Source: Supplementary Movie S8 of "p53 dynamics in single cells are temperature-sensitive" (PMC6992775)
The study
The authors film a fluorescent p53 reporter in living A549 human lung carcinoma cells held at temperatures from 33 °C to 41 °C, with or without 10 Gy X-ray irradiation, and track p53 levels in thousands of single cells to test whether temperature affects the p53 response to DNA damage.

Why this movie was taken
It is one of two movies cited for 39 °C. Cells were equilibrated at 39 °C for 14 h and filmed at that temperature. One movie of the pair should be irradiated cells and the other untreated; the file does not say which, and this one is probably, but not certainly, the irradiated one (10 Gy, just before filming). Green is taken to be p53 fused to the yellow fluorescent protein mVenus; brighter means more p53. The cells also carry a nuclear marker, H2B-mCerulean, which is not evident in the frames. Single panel, widefield fluorescence, 20× objective, one frame every 15 min for about 24 h (97 frames). No clock or scale bar is seen.

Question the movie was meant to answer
Does the p53 level in individual cells kept at 39 °C change over a day, and if so when, and how alike are the cells?

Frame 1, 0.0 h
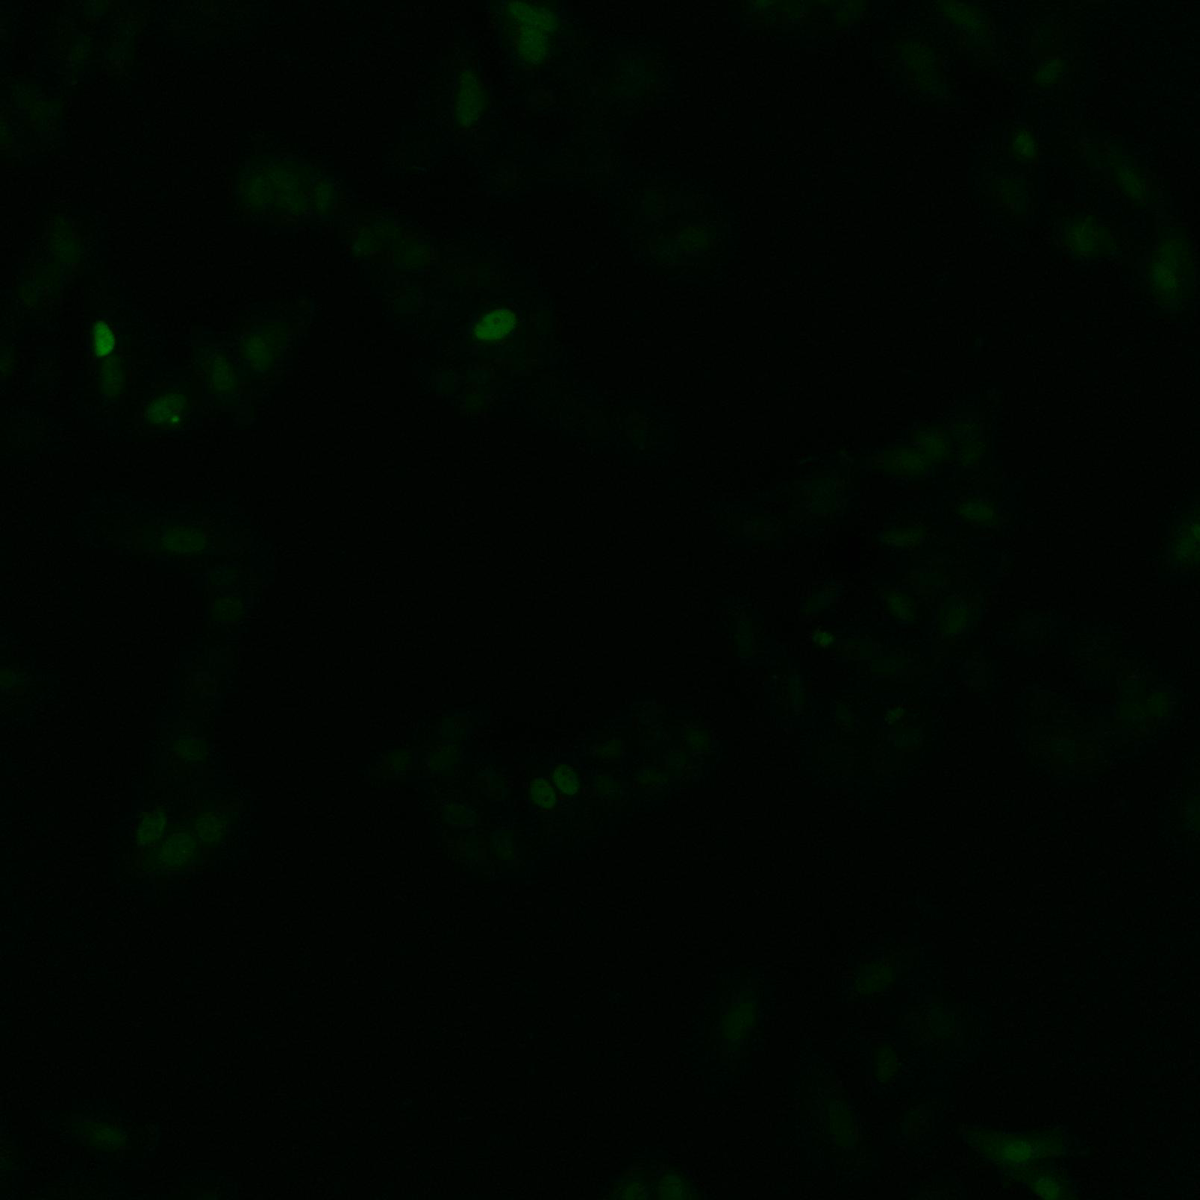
These A549 lung carcinoma cells retain wild-type p53, followed here as a p53-mVenus fusion. Cells make p53 continuously, but MDM2 tags it with ubiquitin and the proteasome destroys it, normally within tens of minutes, so its level stays low. In other work, double-strand breaks activate ATM, which weakens MDM2's hold on p53. The accumulating p53 then switches on p21, which halts the cell cycle, and MDM2, which brings p53 down again. That delayed negative feedback can produce pulses several hours apart. The experiment asks whether this loop behaves normally at 39 °C, a fever-range temperature that could alter synthesis, degradation and repair rates together.

At the start most cells, growing as loose islands, hold p53 low: their nuclei are barely brighter than the surrounding cytoplasm. A few differ strongly. Two isolated nuclei are several times brighter than their neighbours, and one shows dark patches, probably nucleoli that exclude the fusion. These cells may carry spontaneous damage or simply express more reporter. Two adjacent nuclei of matching intermediate level could be recent sisters that inherited similar p53. If the cells were just irradiated, p53 has not yet visibly accumulated across the population, so this is effectively the baseline.

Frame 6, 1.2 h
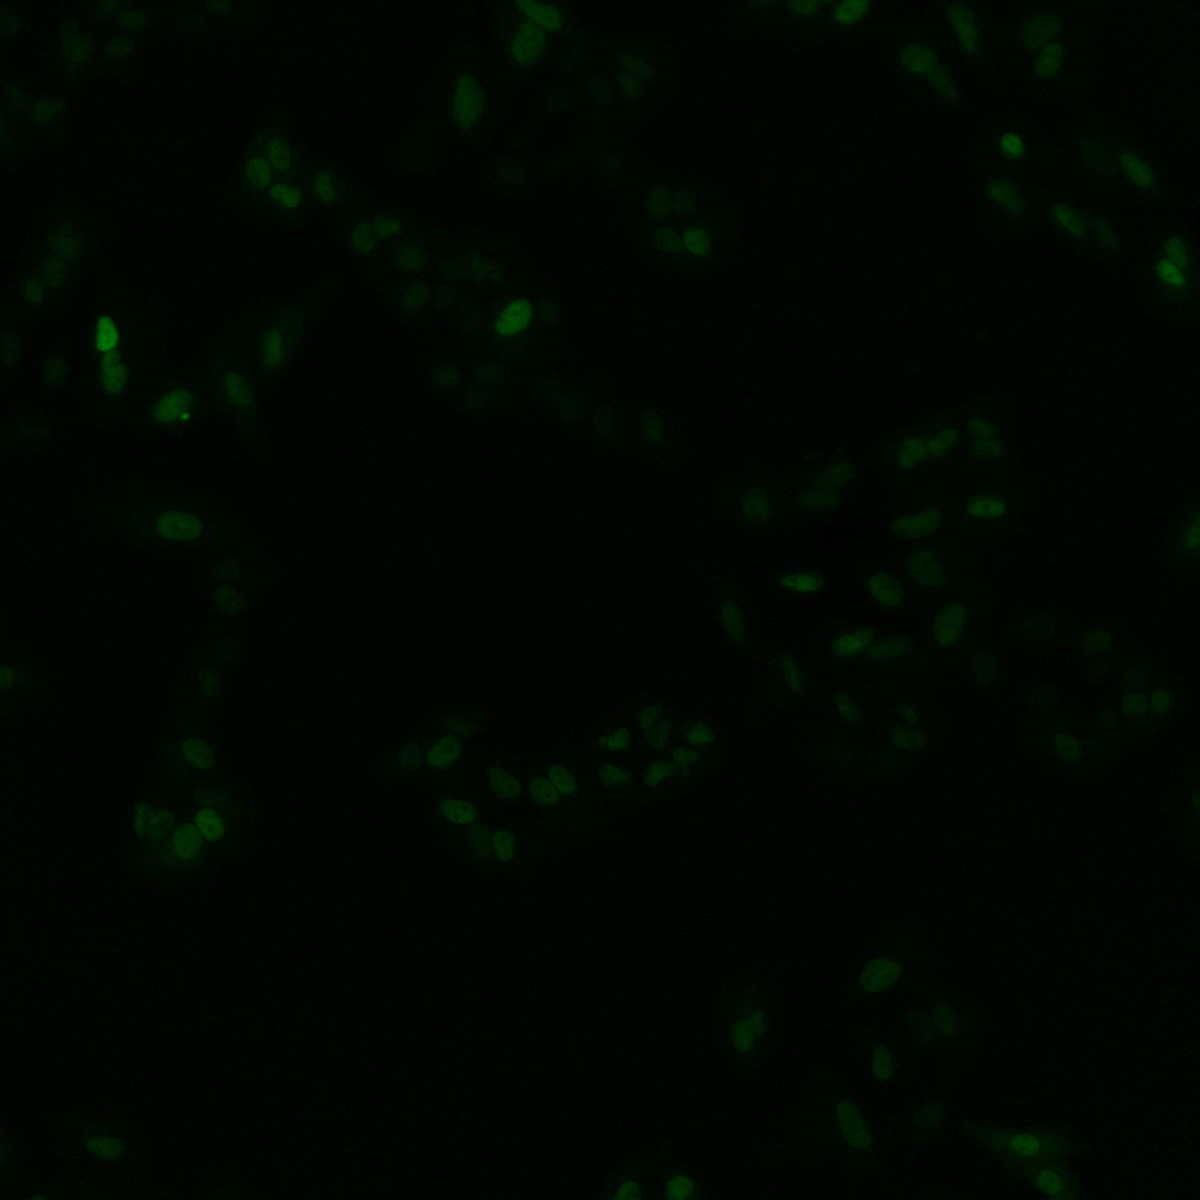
Cells across every island are now accumulating p53 in their nuclei together. Nuclei that barely stood out from their cytoplasm begin to emerge by about half an hour and brighten gradually, until most are distinct at 1.2 h. This near-synchrony implies a shared trigger and fits irradiation just before filming, though without the paired movie a response to handling cannot be excluded. Sharper focus may exaggerate the change, but some nuclei were already crisp at the start, so focus alone is unlikely to explain it.

Because cells make p53 continuously, blocking its destruction is enough to raise it this fast; probably ATM has weakened MDM2's grip, with no new p53 transcription needed.

The response is graded: some nuclei remain faint beside brighter neighbours. The cells that began brightest gain little, perhaps because their p53 was already stabilised, and the intermediate pair now resembles its neighbours. No decline that would reveal MDM2 feedback is visible yet.

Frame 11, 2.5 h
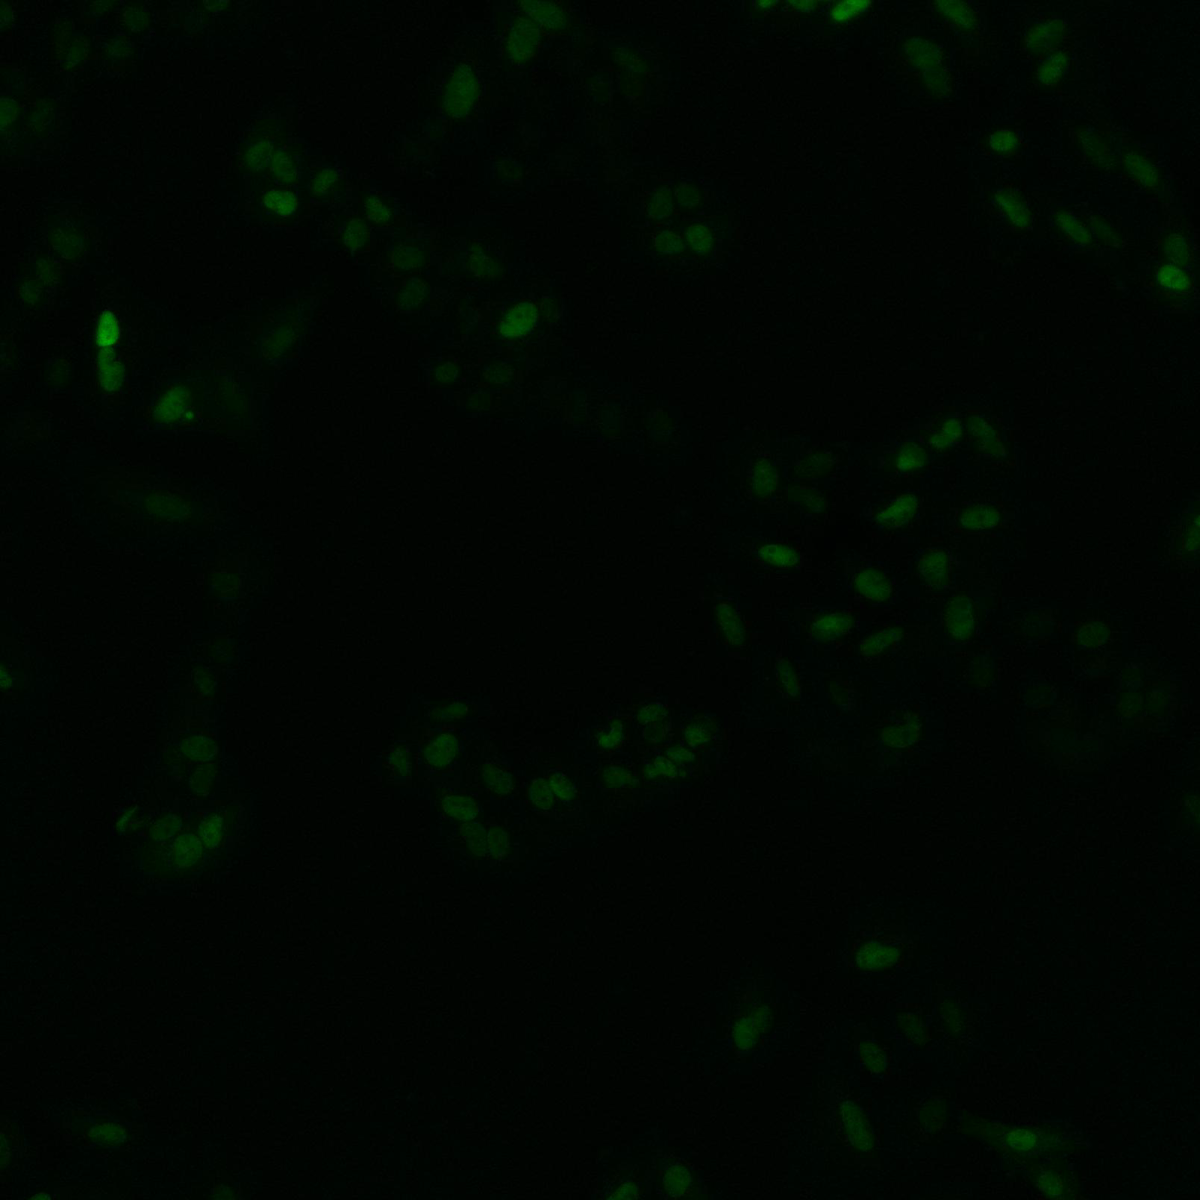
The first p53 pulse now reaches its crest. The typical nucleus gains only about a fifth between 1.2 and 2.5 h, after doubling in the first 1.2 h, and the rise stops at about 2.25–2.5 h. More than half the cells still add p53, while only about one in sixteen has clearly dropped. Synthesis and slowed destruction are probably near balance.

Three elongated cells near the brightest pair run ahead of the rest. Their nuclei peak at about 1.2–1.8 h and have lost a third to a half of their signal by 2.5 h. In the one below the pair, the light summed over a wide area around the nucleus falls as well, by about 30%, so p53 is more likely being lost than merely blurred. Newly made MDM2 may be restoring p53 destruction early in these cells.

Of the cells that began brightest, the isolated one holds level while the brightest of all adds about a quarter more, so neither shares the fall. No synchronous end to the pulse is visible yet.

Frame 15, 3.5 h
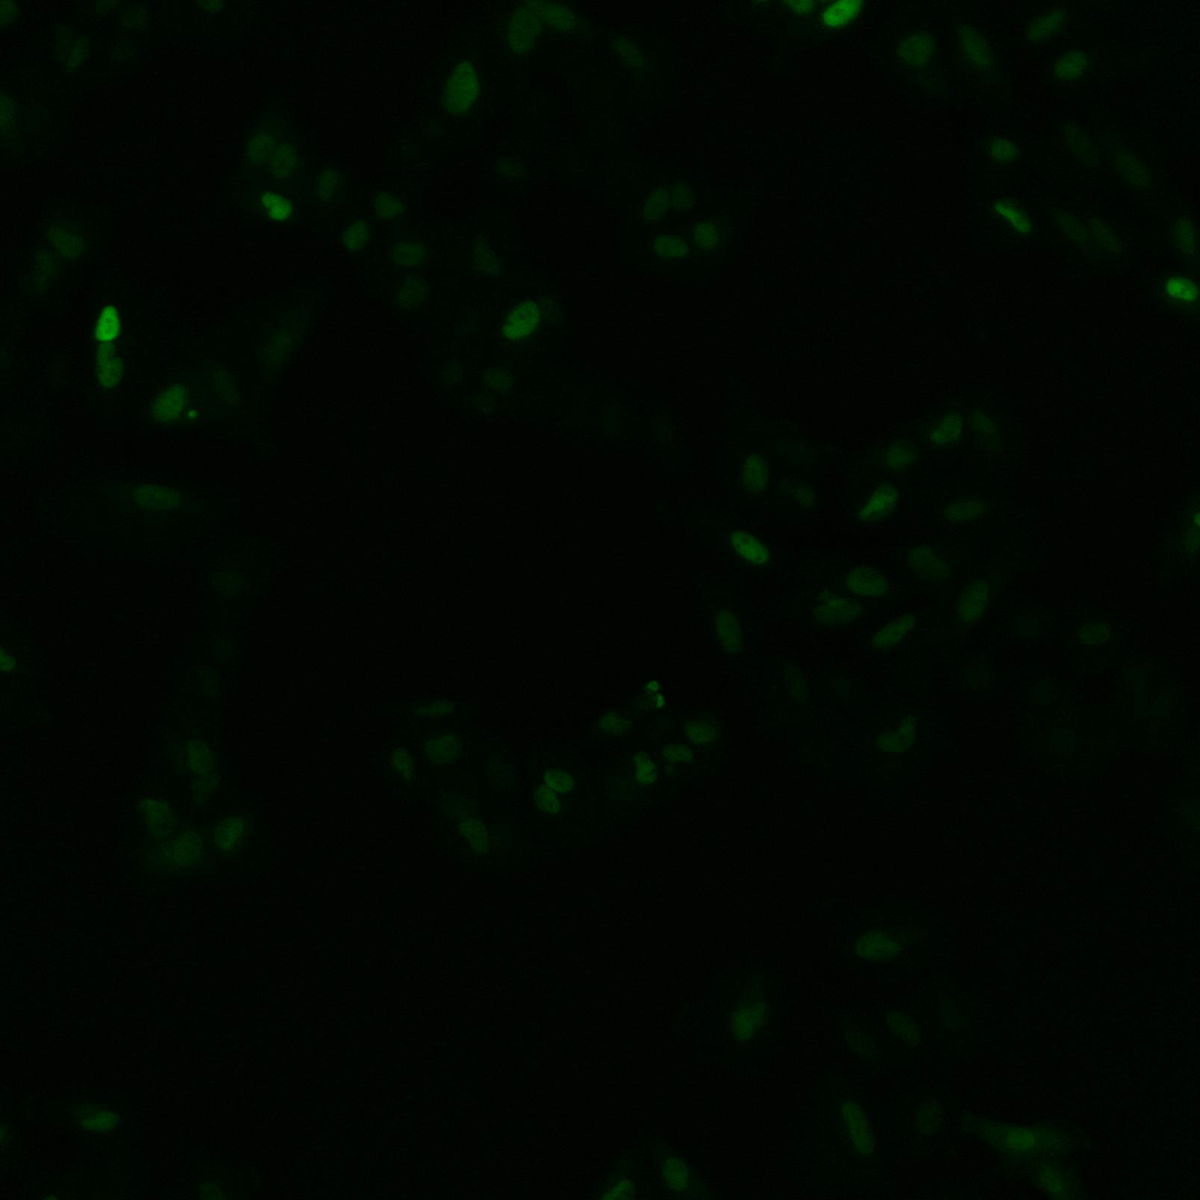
Most cells are now clearing p53, so the fall that a minority began by 2.5 h has become the commonest behaviour: about four in ten nuclei lose more than 15% over this hour and only one in ten gain that much. Nuclei in the large island lose about a quarter. This suits the delayed MDM2 feedback: p53 has probably driven enough new MDM2 to restore its own destruction, and at its normal short half-life p53 would drain this fast. The first pulse therefore crested at about 2–2.5 h, near the timing reported at 37 °C in other cells.

The brightest cell does the opposite and keeps gaining p53 beside fading neighbours, arguing against general bleaching or defocus. It may still sense damage or make less MDM2.

The elongated cell below the brightest pair, which faded early, starts to regain nuclear p53 as the majority falls. Having peaked and drained first, it may be first to begin a second pulse.

In the lower central island, one nucleus shrinks from about 3.0 h into two or so small bright bodies, probably a dying cell.

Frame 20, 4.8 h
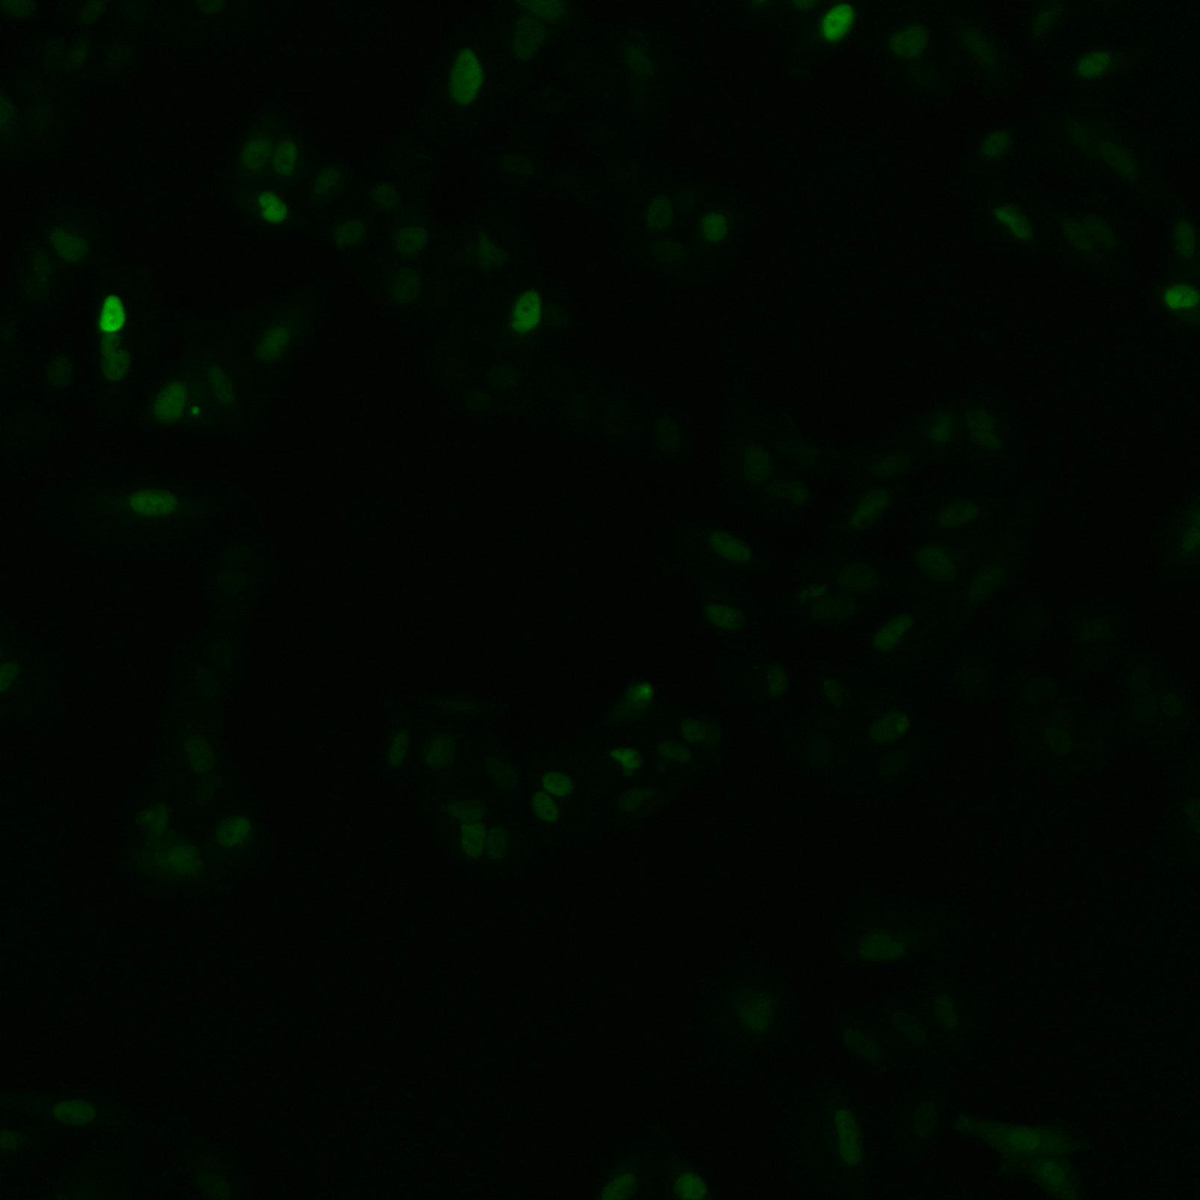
The first pulse ends: p53 in the typical nucleus reaches its low point at about 4.5 h and by 4.8 h has stopped falling. In the large island nuclei drop to a little over half of their crest, yet remain nearly twice as bright as at the start, so clearance is incomplete. A decline over roughly two hours suits p53 destruction restored by newly made MDM2 while synthesis continues.

A few cells run in the opposite phase. The elongated cell below the brightest pair more than doubles its nuclear p53 from its low point at about 2.75 h, and two neighbours that also faded by 2.5 h become clear again. These three probably finished a short first pulse and have begun a second. The total light around the nucleus of the first of them rises too, so refocusing alone does not explain it. In a four-cell cluster, one nucleus brightens late while its neighbours fade. Breaks still unrepaired could re-trigger ATM in such cells.

The brightest cell climbs steadily while its touching neighbour loses p53, so two adjoining cells run in opposite directions.

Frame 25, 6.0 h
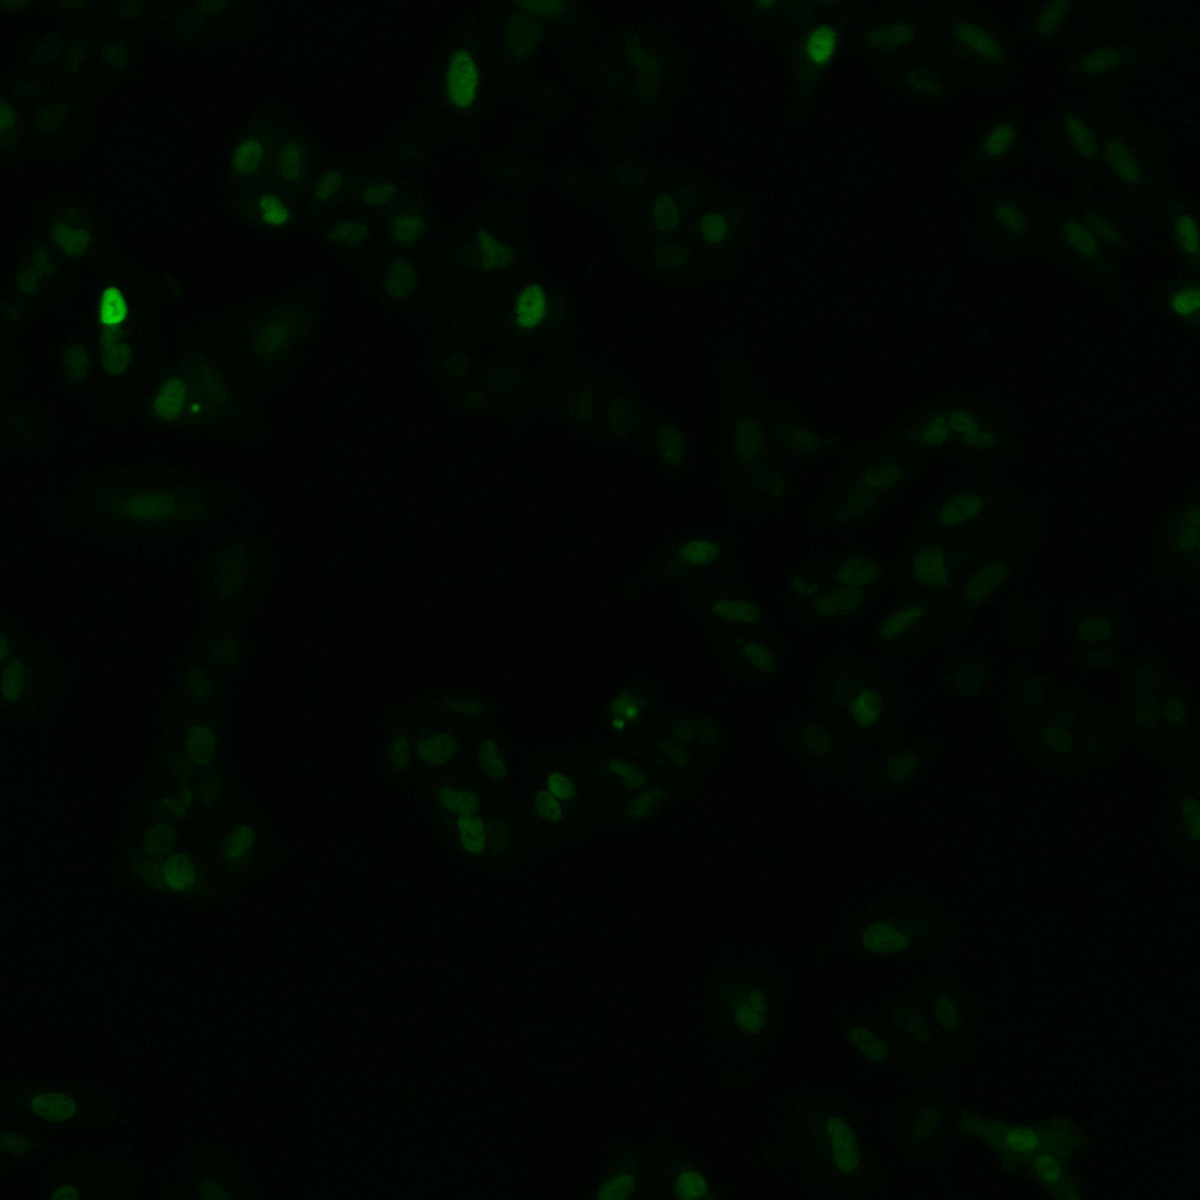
The population begins a second p53 pulse. From the low point at about 4.5 h, nuclear p53 turns upward across the islands: between 4.8 and 6.0 h more than half the cells gain over 15%, about one in seven lose that much, and the typical nucleus gains about a fifth. The large island joins in, regaining roughly 40% from its low. The light summed over a wide area around each nucleus rises just as much, so refocusing does not explain it. As MDM2 declines with p53, unrepaired breaks probably let ATM stabilise p53 again.

The elongated cell below the brightest pair and a neighbour now lose nuclear p53 while those other nuclei gain it, ending the extra pulse they had built by 4.8 h. They therefore run out of phase with the majority, with pulses about 3.5 h apart so far.

At the edge of the lower central island, the remains of the cell that fragmented near 3–4 h again resolve into compact bright bodies beside a more diffuse signal. The brightest cell is still gaining p53.

